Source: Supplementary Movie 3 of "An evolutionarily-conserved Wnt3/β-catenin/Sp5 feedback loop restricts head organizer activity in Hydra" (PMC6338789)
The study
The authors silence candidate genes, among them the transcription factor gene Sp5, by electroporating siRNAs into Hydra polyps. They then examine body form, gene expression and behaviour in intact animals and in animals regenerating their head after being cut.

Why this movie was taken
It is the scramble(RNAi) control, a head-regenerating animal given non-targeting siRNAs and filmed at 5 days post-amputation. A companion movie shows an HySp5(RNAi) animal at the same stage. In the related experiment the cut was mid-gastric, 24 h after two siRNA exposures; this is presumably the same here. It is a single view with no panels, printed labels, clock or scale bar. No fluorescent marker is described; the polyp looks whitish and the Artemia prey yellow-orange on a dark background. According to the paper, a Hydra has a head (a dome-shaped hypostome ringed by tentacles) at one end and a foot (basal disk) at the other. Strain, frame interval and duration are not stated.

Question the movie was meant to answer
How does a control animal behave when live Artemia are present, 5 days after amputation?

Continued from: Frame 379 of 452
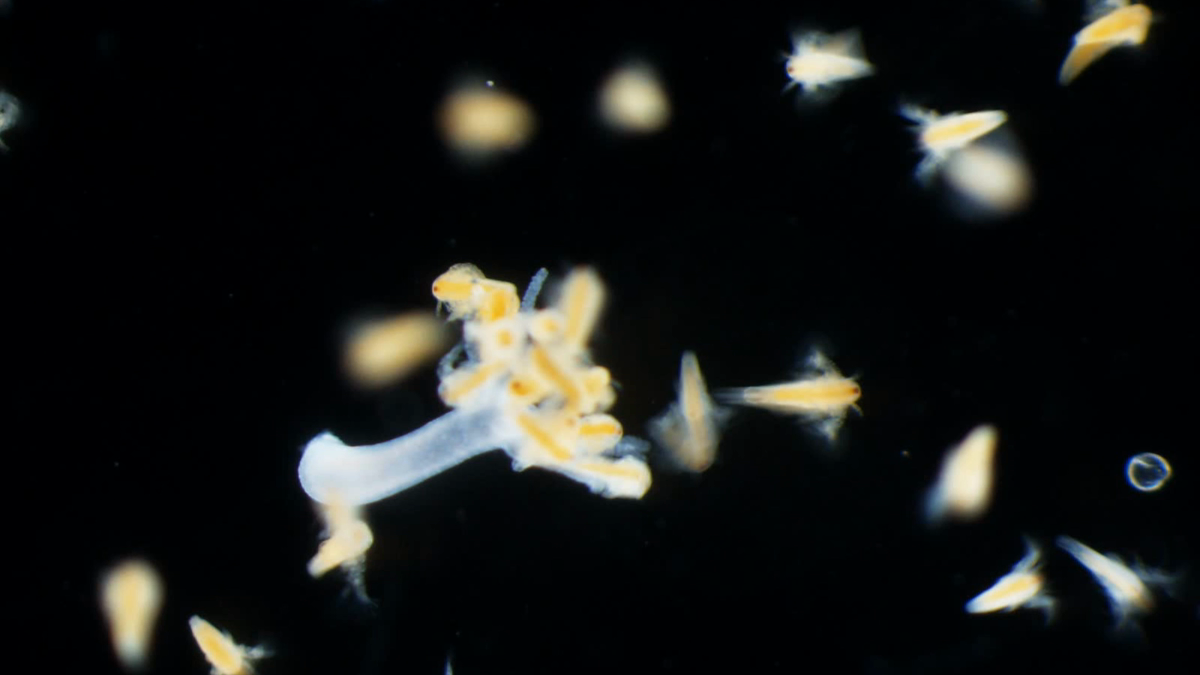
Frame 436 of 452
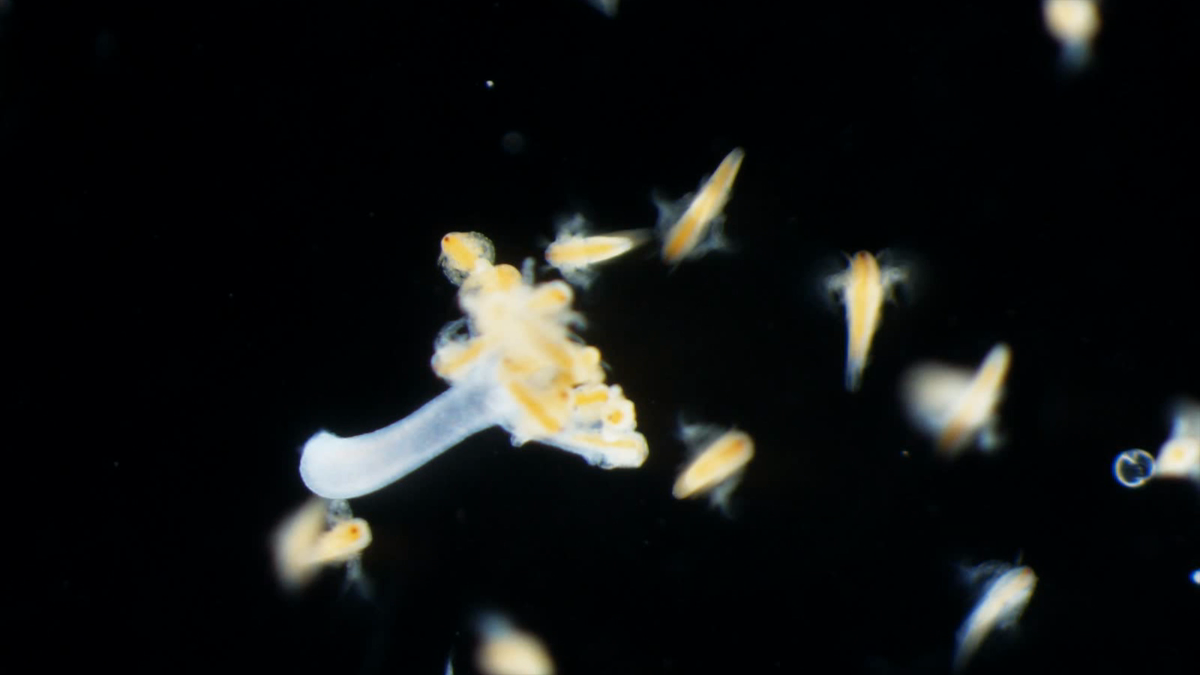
The polyp can still catch prey with its head already crowded, so gathering continues without visible swallowing. A swimmer on the prey-facing side stops against the outer end of the cluster beside the lowest captive, where a pale beaded stretch of tentacle briefly spans the gap. The prey is then drawn quickly into the cluster and stays packed there. Nematocyte discharge followed by contraction of this tentacle is the likely cause, which suggests that partly retracted tentacles still carry usable nematocytes.

Older captives have quietened. The lowest one is now almost motionless, and the far-side tentacle's latest nauplius moves far less than when it was hauled in, though it eases slightly outward. Venom, tight wrapping by tentacles or exhaustion could each explain this.

Not every nauplius at the cluster is held: a blurred one at its upper edge swims off early. Near the foot, one nauplius stays in place while its companion drifts past the basal disk and back. It may be stuck to foot mucus or the dish, but no tentacle is visible on it.

A blurred swimmer finally veils the cluster, so the projecting tentacle end's apparent shortening is uncertain. The column remains unbulged and the mouth hidden.

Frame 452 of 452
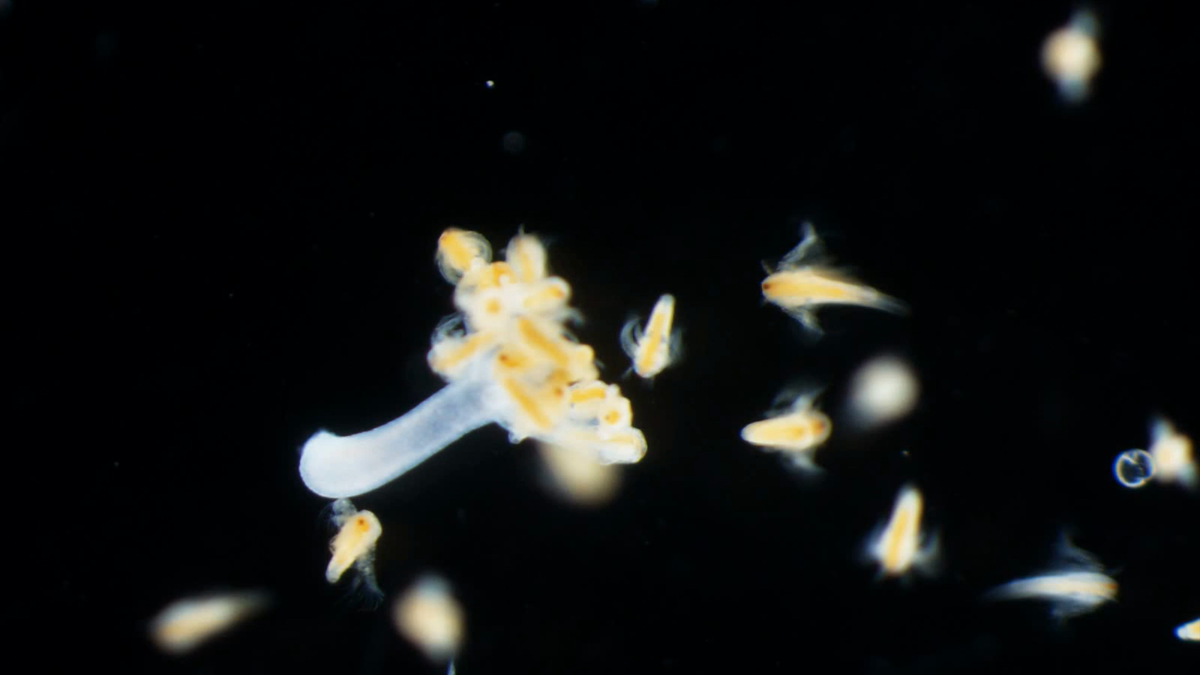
The polyp ends the movie still gathering and holding prey, probably with one more capture. A swimmer reaches the cluster's upper edge where the beaded tentacle end had projected, then quickly swings upright and finishes packed among the captives. Nematocyte discharge and tentacle bending would explain this, but its own stroke could have turned it, and the clip ends too soon to prove a hold. The far-side tentacle's latest nauplius stays tethered. The blurred swimmer veiling the cluster slides out below it, so it was passing at another depth.

Near the foot, the companion swims away while the other nauplius turns in place, which supports local sticking there.

The column never bulges and the hypostome stays buried, so the movie shows neither mouth opening nor swallowing. It does show that this control's regenerated tentacles probably catch, retain and haul prey by day 5, implying working nematocytes and contractile epithelium. Whether the mouth is functional remains untested here.

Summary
A Hydra catches prey with tentacle nematocytes, which sting or entangle on contact. Epithelial muscle processes then contract to bring prey to the mouth. The frame interval is unknown, so times are frame numbers. At frame 1 the regenerated head holds long, relaxed tentacles in a fishing posture. Nauplii arrive by frame 59, but early crossings (59–67) look like near misses and bring no clear response. Between frames 67 and 91, nauplii stop against tentacles and tug on them, the first probable captures. From 116–138 several tentacles shorten and draw prey headward, and by 158–177 the upward and far-side tentacles join in and one captive ends lying across the head. By 252 a cluster of captives sits around the head, and later captures (about 209, 275, 436, possibly 452) add to it. Older captives grow quiet toward the end. Nematocyst discharge is inferred from prey that stay attached. The column stays still and unbulged, and prey hide the hypostome, so neither mouth opening nor swallowing is seen.

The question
Partly answered. With live Artemia present, this control polyp probably captures many nauplii with its regenerated tentacles, hauls them in and holds them at its head. Tethering at frames 91–116, hauling at 128–177 and the persistent cluster at 252–452 show this well; individual captures are less certain where prey overlap. Swimming prey nearby do not by themselves trigger an obvious response (59–67). Ingestion is unanswered: prey cover the mouth from about frame 170, and the clip ends with prey still outside. That is no sign of a defect, since the paper's intact-control clip of similar length also ends with prey held outside the body. In other work, full tentacle curling to glutathione took up to about two minutes [PMC4212090]. This is one animal, and the movie alone cannot show how Sp5-silenced polyps differ.

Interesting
1. Tentacles respond at different times: the far-side one stays long with its prey while others shorten (138), and the upward one contracts abruptly (about 150). Control may be largely local before any head-wide coordination. Timing differences are fairly sure, the cause is not. Calcium imaging of nerves and epithelial muscle, with prey given to one tentacle, would test this.

2. Captures continue with the head already loaded (about 209, 275, 436). Nematocytes may remain plentiful, and feeding inhibition may not yet have set in. Moderately sure. Counting captures and undischarged nematocytes over a longer feed, including after prefeeding, would test it.

3. Captives still struggle after tethering (103, 201) but quieten later; the lowest is almost motionless by 380–436. Entangling threads may hold prey first while venom or tentacle wrapping stills them later. The quieting is fairly sure for that captive, the cause is not, and the real delay is unknown. Timing paralysis with a known frame rate, and comparing nematocyst types in regenerated and uncut tentacles, would test it.

